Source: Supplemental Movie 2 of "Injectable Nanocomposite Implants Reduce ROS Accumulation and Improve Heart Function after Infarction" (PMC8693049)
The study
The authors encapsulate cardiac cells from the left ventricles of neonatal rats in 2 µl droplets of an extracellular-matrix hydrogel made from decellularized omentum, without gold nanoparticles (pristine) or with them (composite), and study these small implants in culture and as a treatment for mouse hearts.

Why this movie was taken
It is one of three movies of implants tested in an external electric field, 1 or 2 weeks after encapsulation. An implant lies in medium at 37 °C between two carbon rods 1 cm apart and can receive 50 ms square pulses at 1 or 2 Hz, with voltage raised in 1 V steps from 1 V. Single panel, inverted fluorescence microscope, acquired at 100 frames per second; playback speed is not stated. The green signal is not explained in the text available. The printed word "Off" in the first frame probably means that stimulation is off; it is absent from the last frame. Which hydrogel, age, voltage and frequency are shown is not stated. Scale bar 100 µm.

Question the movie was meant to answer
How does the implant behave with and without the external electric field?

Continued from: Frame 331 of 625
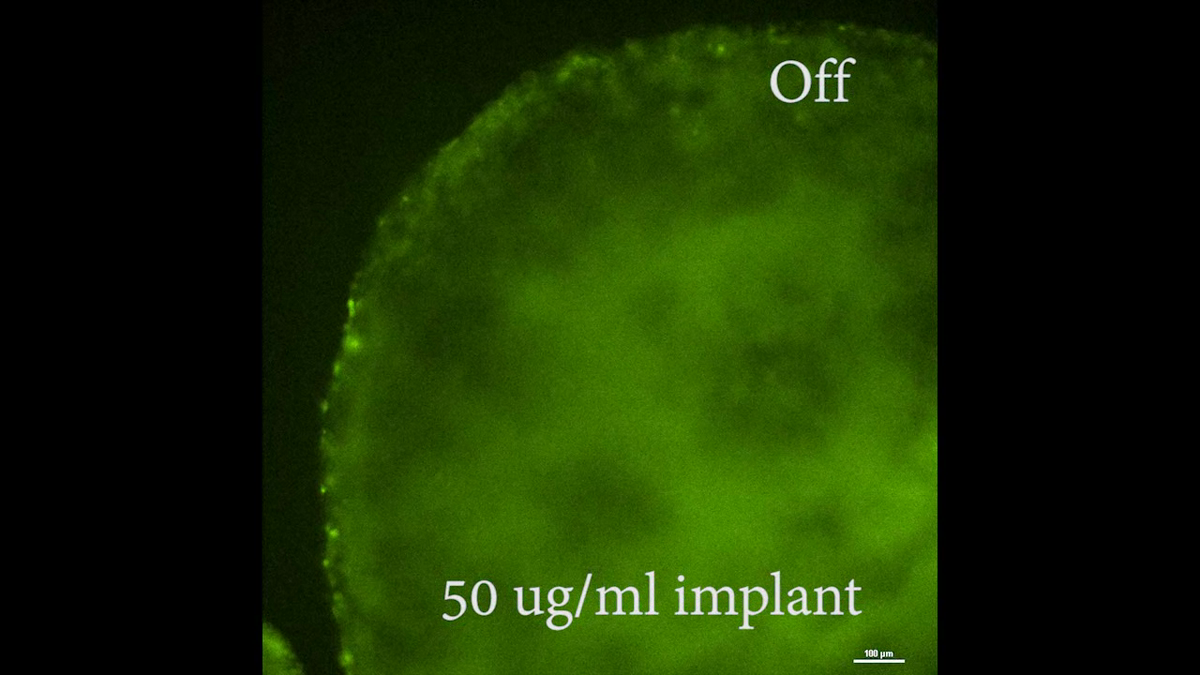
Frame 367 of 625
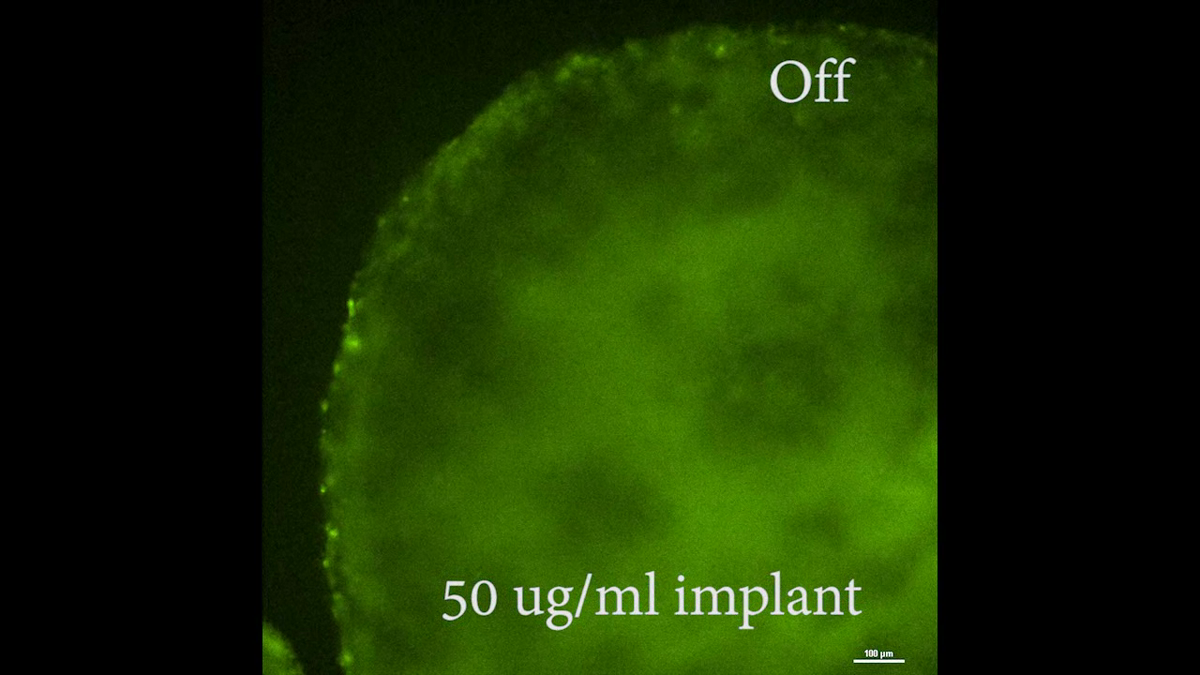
The implant remains at rest without pacing. The rim cells and the dark interior patches keep their places apart from a slow outward creep of a few tenths of a micrometre, and the interior glow shows no rise and decay like the five paced beats.

At 25 frames per second, the quiet since the last paced beat now spans almost 6 s, similar to the quiet before pacing. In spontaneously beating cardiac cells generally, fast pacing can leave a pause, because the sodium load stimulates the sodium-potassium pump, whose outward current delays the next beat. That overdrive suppression is not needed here: the tissue was equally silent before any pulse. A lack of pacemaker drive explains both phases more simply. Poor excitability no longer fits, because these cells answered the pulses with release and contraction.

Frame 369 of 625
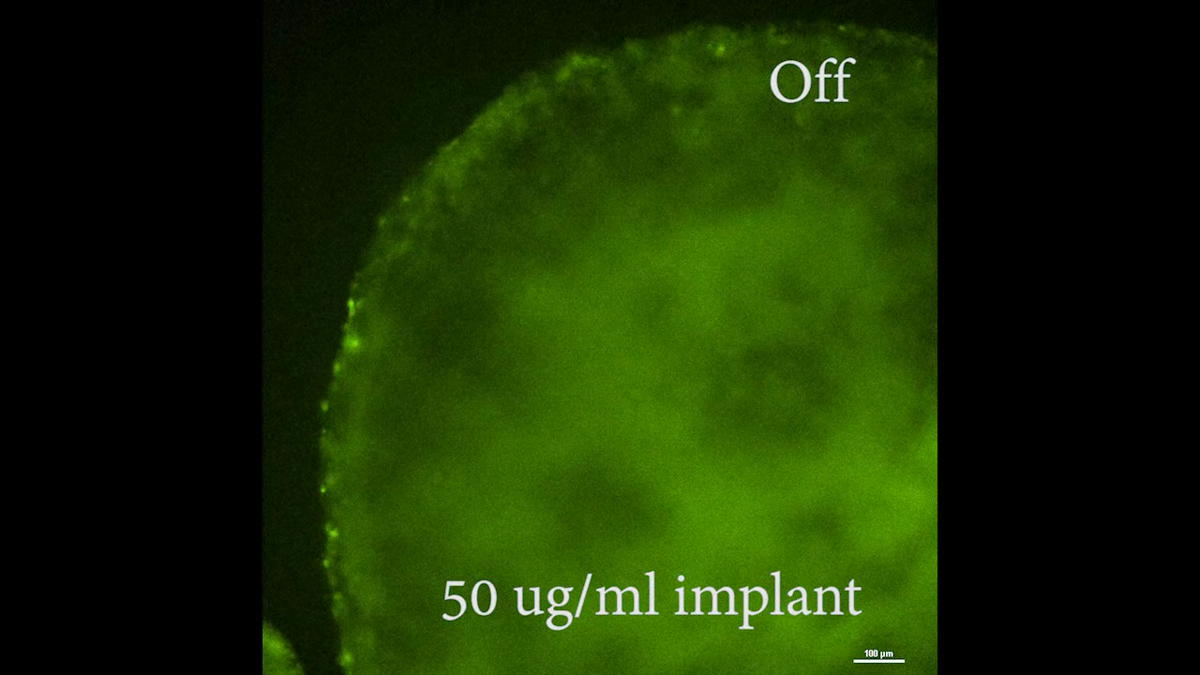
The implant fires again. Its glow rises by about 1.3% within two frames, over much of the tissue and not in the medium outside, while the rim has barely begun to move. As at the first beat, probable calcium release comes before shortening. The cells have rested for almost 6 s and still respond abruptly and together, so the stores and release channels are ready.

The rise again leads around the large dark patch, under the upper rim and at the lower end of the left rim, while the middle of the left rim and the centre lag. Because this order repeats, it is unlikely to be video noise. Those regions may face the field more favourably, hold better-connected cells, or start the excitation that others receive.

The label still reads "Off". The first 1 Hz beat also preceded its label, so a new pulse train has probably begun; one beat alone could also be spontaneous.

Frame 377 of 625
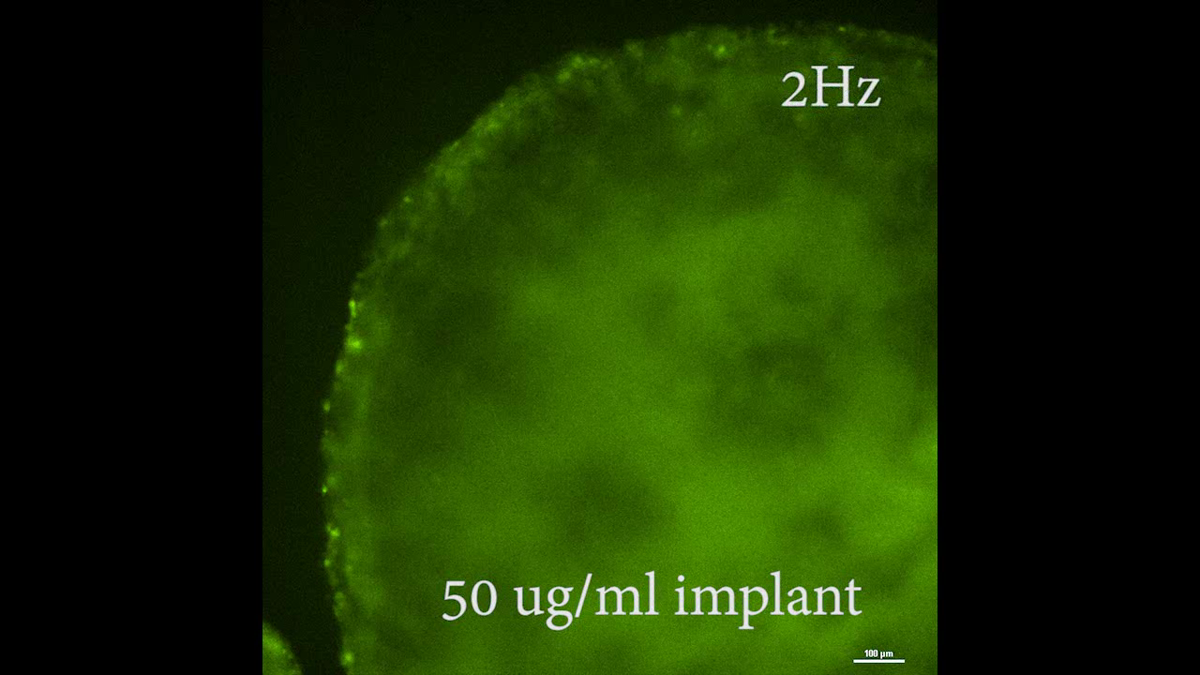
The implant contracts strongly as the label changes to "2 Hz". The glow reaches its plateau first, and the rim cells are then drawn inward by about 3.5 to 4 µm, with the neighbouring piece again pulling in the opposite direction. The movement grows smoothly over several frames and starts before the label appears, so it is a contraction rather than a splice or focus change. The pulse train probably began about a third of a second before the label, as at 1 Hz.

This beat is about as large as the first 1 Hz beat and larger than the four that followed it. A beat after rest may be larger because the sarcoplasmic reticulum has had time to refill and its release channels to recover; that is a likely explanation, not one the movie tests.

Pulses at 2 Hz come every 0.5 s, so the next should arrive before the glow has fully decayed. Both calcium clearance and relaxation will then be tested.

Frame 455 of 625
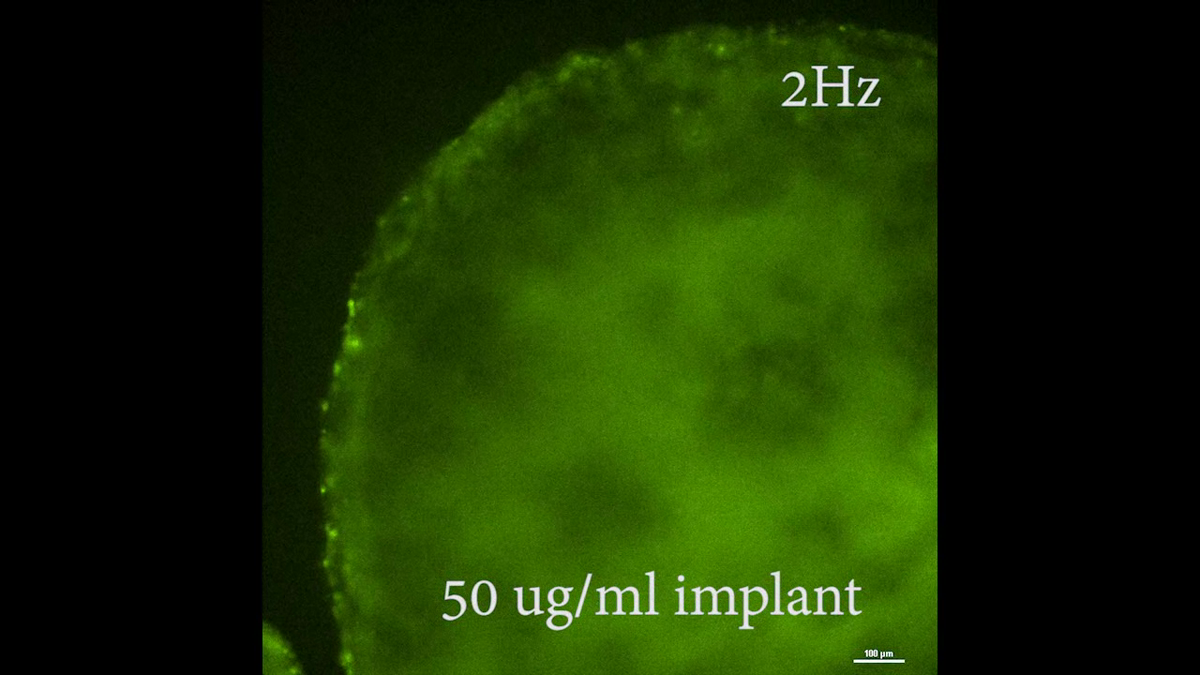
The implant follows the faster pacing. Six further beats appear here, about 12 to 13 frames apart, so each 0.5 s pulse is answered by a rise in glow and a small inward pull of the rim. The cells recover their excitability within half a second.

The beats are smaller than at 1 Hz. The glow swings by less than 1%, and the left rim by well under a micrometre in most beats. Neither returns to rest between pulses: the glow stays more than 1% above its unpaced level, and the rim about a micrometre inward. Calcium probably has too little time to be cleared, leaving diastolic calcium and some tension raised. In rat ventricular myocytes, faster stimulation likewise raises diastolic calcium (PMC5556151). Fresh pulses may also find release channels and stores only partly recovered.

Because the field acts on many cells directly, this shows excitability at 2 Hz more surely than it shows conduction between cells.

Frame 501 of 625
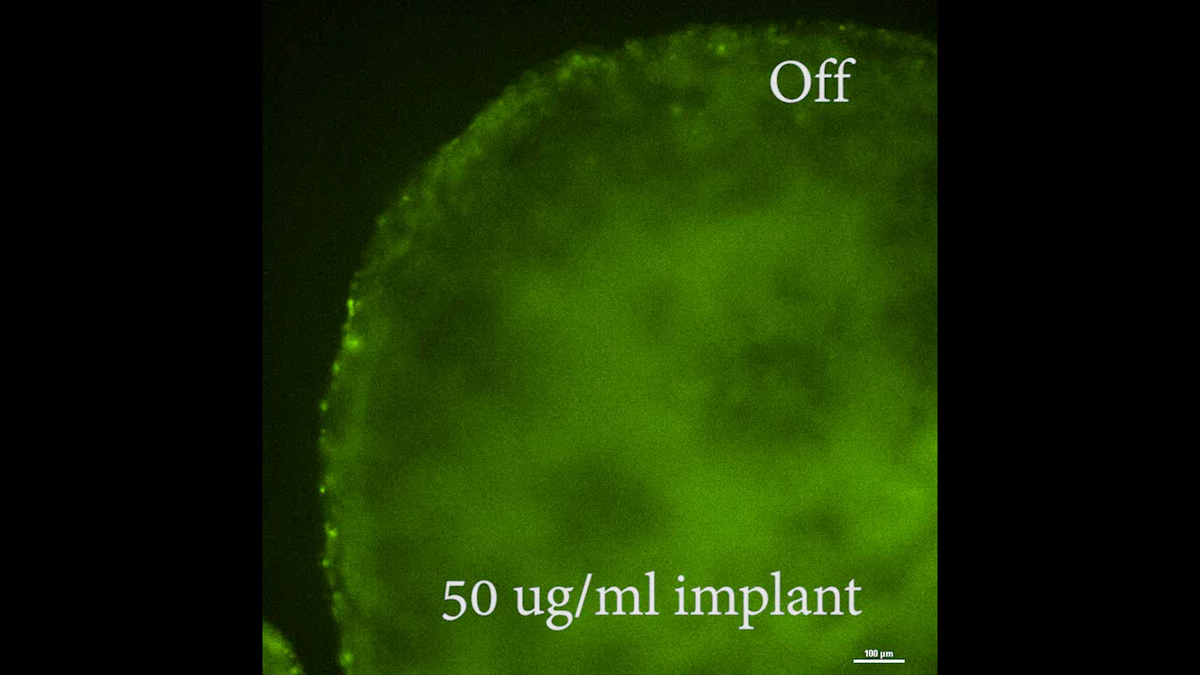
The implant gives three more 2 Hz beats and then relaxes into "Off". The beats begin near frames 457, 470 and 482, making ten in the train. The next, due near frame 495, is absent, although the label changes a few frames later. As after 1 Hz, the pulses probably ended just before the label, and no self-sustained rhythm follows.

Without the next pulse, the glow falls below the level it held between beats, and the rim moves outward by one to two micrometres. The tissue had therefore been held in incomplete relaxation during 2 Hz pacing. Transients had partly fused, probably because SERCA and sodium-calcium exchange could not return calcium to rest within half a second; with more time, calcium falls and the remaining tension is released.

The response is reversible. Both paced rhythms stop with the pulses, which argues that the field sets the rate.

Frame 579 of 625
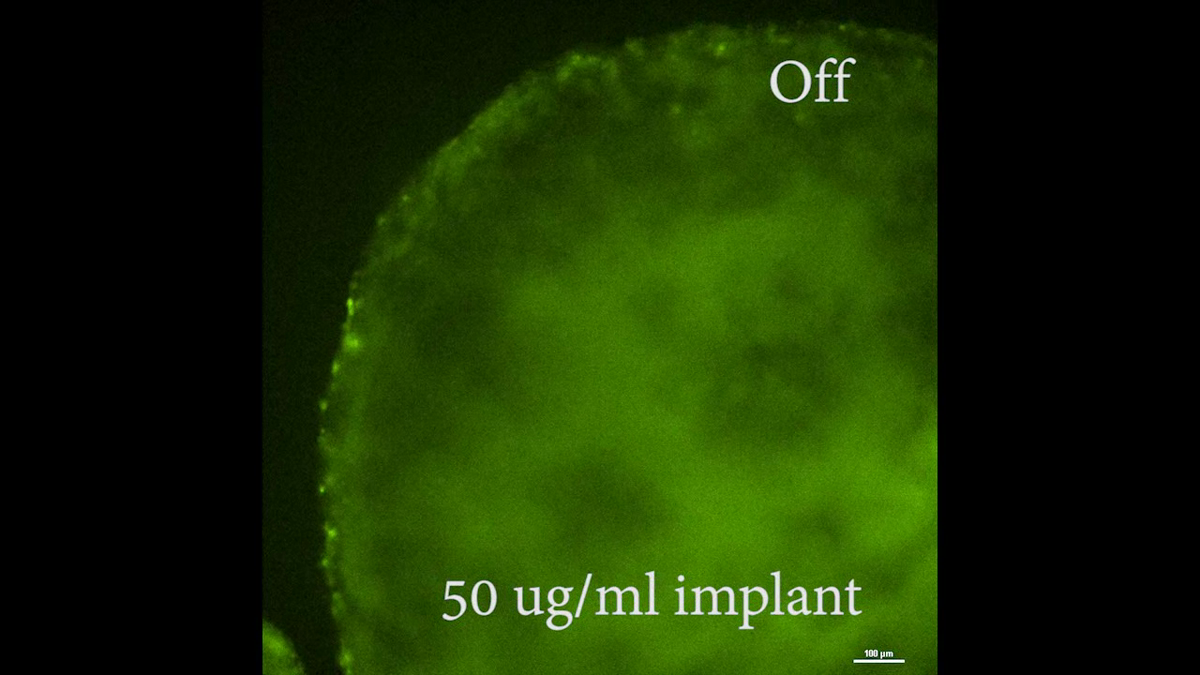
The implant as a whole stays quiet after 2 Hz pacing, as its glow settles to the resting level and its rim continues to creep outward. No tissue-wide beat interrupts about 3 s without pulses.

One small local event breaks the stillness. Around frames 555 to 567, about 3 s after the last paced beat, part of the left rim moves inward by a little over half a micrometre and relaxes within about half a second. The upper-left rim moves slightly too, but the neighbouring piece does not. At nearly the same time a deeper cell or small cluster inside the left rim brightens by several percent and stays bright. A local group of cells has probably fired spontaneously without recruiting the whole implant; sustained brightening in the deep spot suggests calcium loading there rather than a normal transient.

Sodium-calcium exchange can turn local spontaneous release into depolarization. Its failure to spread here could reflect too little current, poor coupling to neighbours, or only a few active cells.

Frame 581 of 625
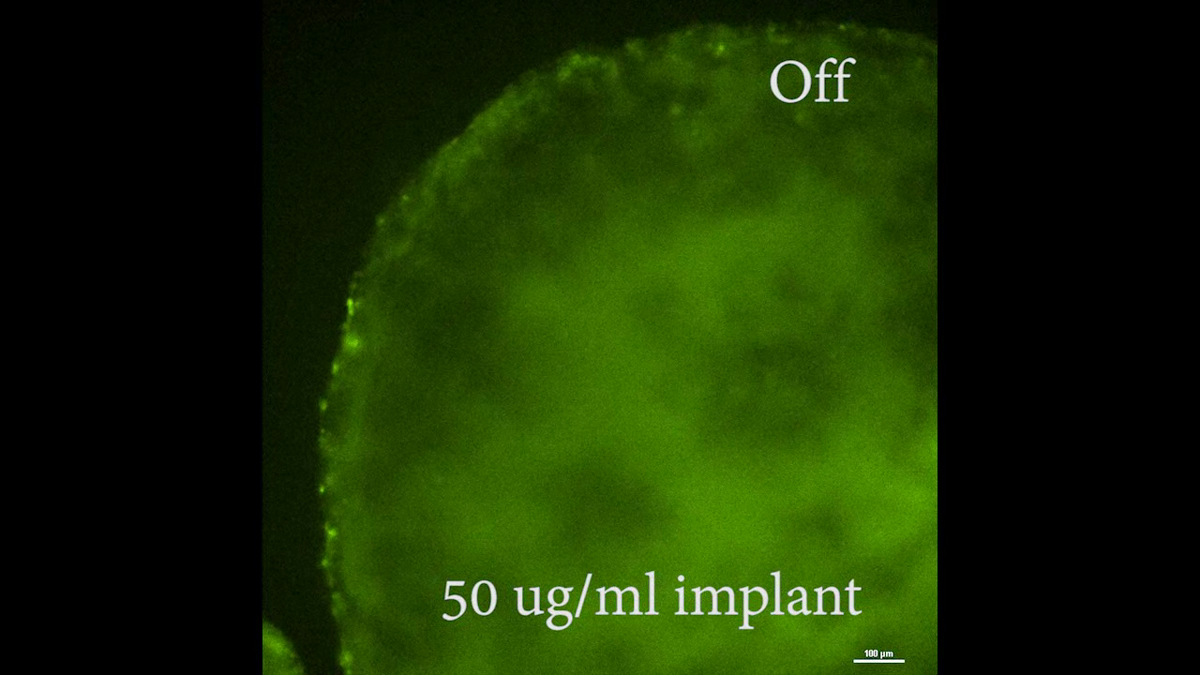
The implant remains at rest after 2 Hz pacing. Its rim cells keep their places, and the tissue shows none of the broad brightening that opened each paced train. The very slight dimming over these two frames is shared by the cell-free medium, so it is not calcium being cleared from cells.

The contrast with the paced beats is informative. When pulses arrived, two frames were enough for the glow to climb by about 1% through much of the tissue, ahead of any large movement. Nothing like that happens here, so the cells are excitable but unstimulated. Two frames add little else.

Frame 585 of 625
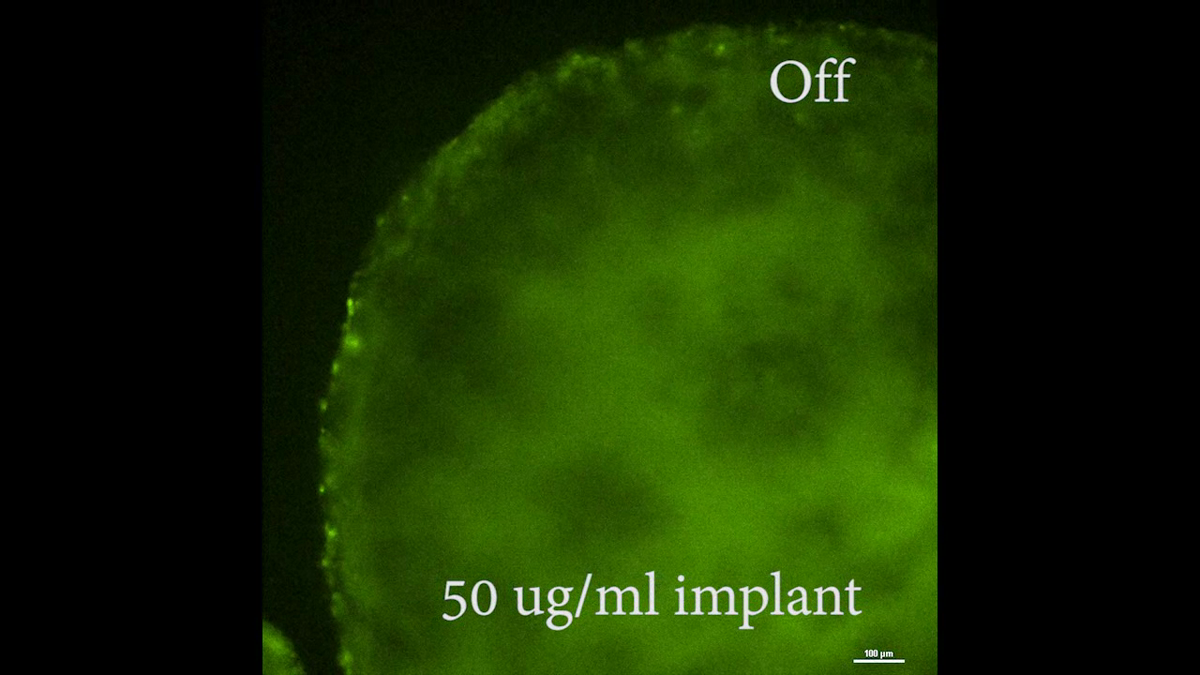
The implant remains at rest after pacing. Its rim cells hold their places, so no contraction pulls on the surface, although the picture darkens sharply within a few frames.

The darkening is not a cellular response: the medium outside the implant loses as much light as the tissue, so stray light or the camera's baseline has changed. Removing a uniform haze also explains why the dark interior patches gain contrast. Calcium clearance would dim the cells and leave the medium alone, and in the paced beats it took several tenths of a second. Nothing here alters the reading that the tissue is quiet between pulses.

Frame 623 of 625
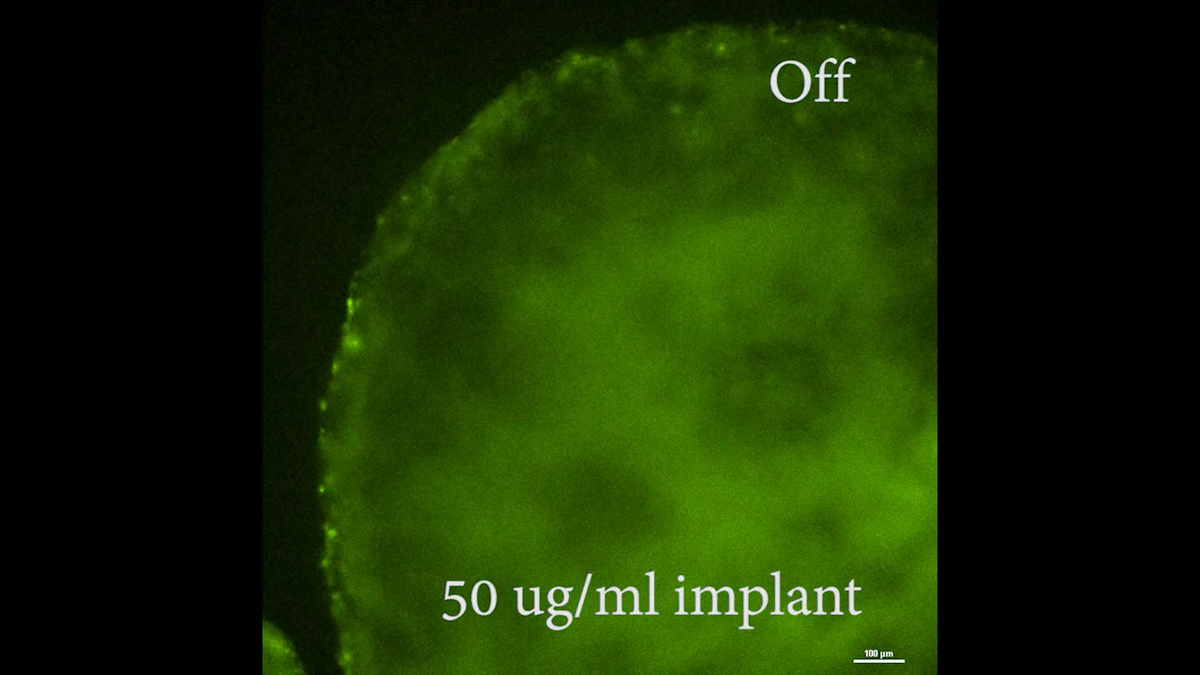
The implant stays at rest. The glow rises and dips again, but the cell-free medium does the same, so these swings are changes in stray light rather than shared calcium release. The rim shows no inward pull, only a continuing outward creep of a few tenths of a micrometre.

This last unpaced phase now spans about 5 s at 25 frames per second. All three unpaced phases therefore lack a whole-tissue spontaneous beat or a rhythm left behind by pacing, apart from beats that begin just before the pacing labels and the small local event in this phase. With five beats in the 1 Hz train and ten in the 2 Hz train, the silence fits ventricular cells that are excitable but have little pacemaker drive.

What remains open is how the beat is shared. Tissue blocked with a gap-junction inhibitor, or stimulated at one point, would separate conduction from direct excitation of many cells by the field.

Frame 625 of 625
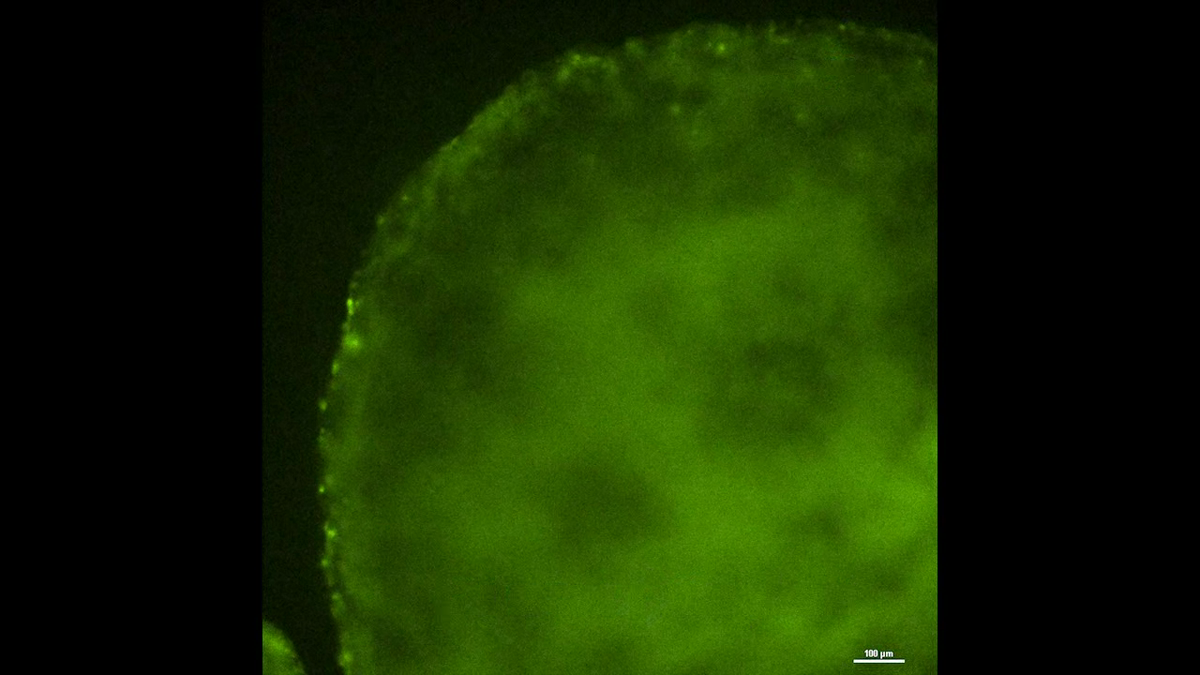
The implant stays at rest as the movie closes. Its rim cells keep their places and the dark interior patch does not shift. The slight brightening is shared by the medium, so it is not the start of a beat. The labels vanish here, which probably marks the end of the annotation rather than a new stimulus.

A true beat looked different in this tissue: the glow rose first within the cells, and the rim followed inward about 0.1 s later. Neither happens here. The tissue ends as it began, without a whole-implant rhythm of its own, but now with evidence that its cells answer the field at 1 and 2 Hz. The rim finishes several micrometres outside its starting position, a slow change separate from the beats.

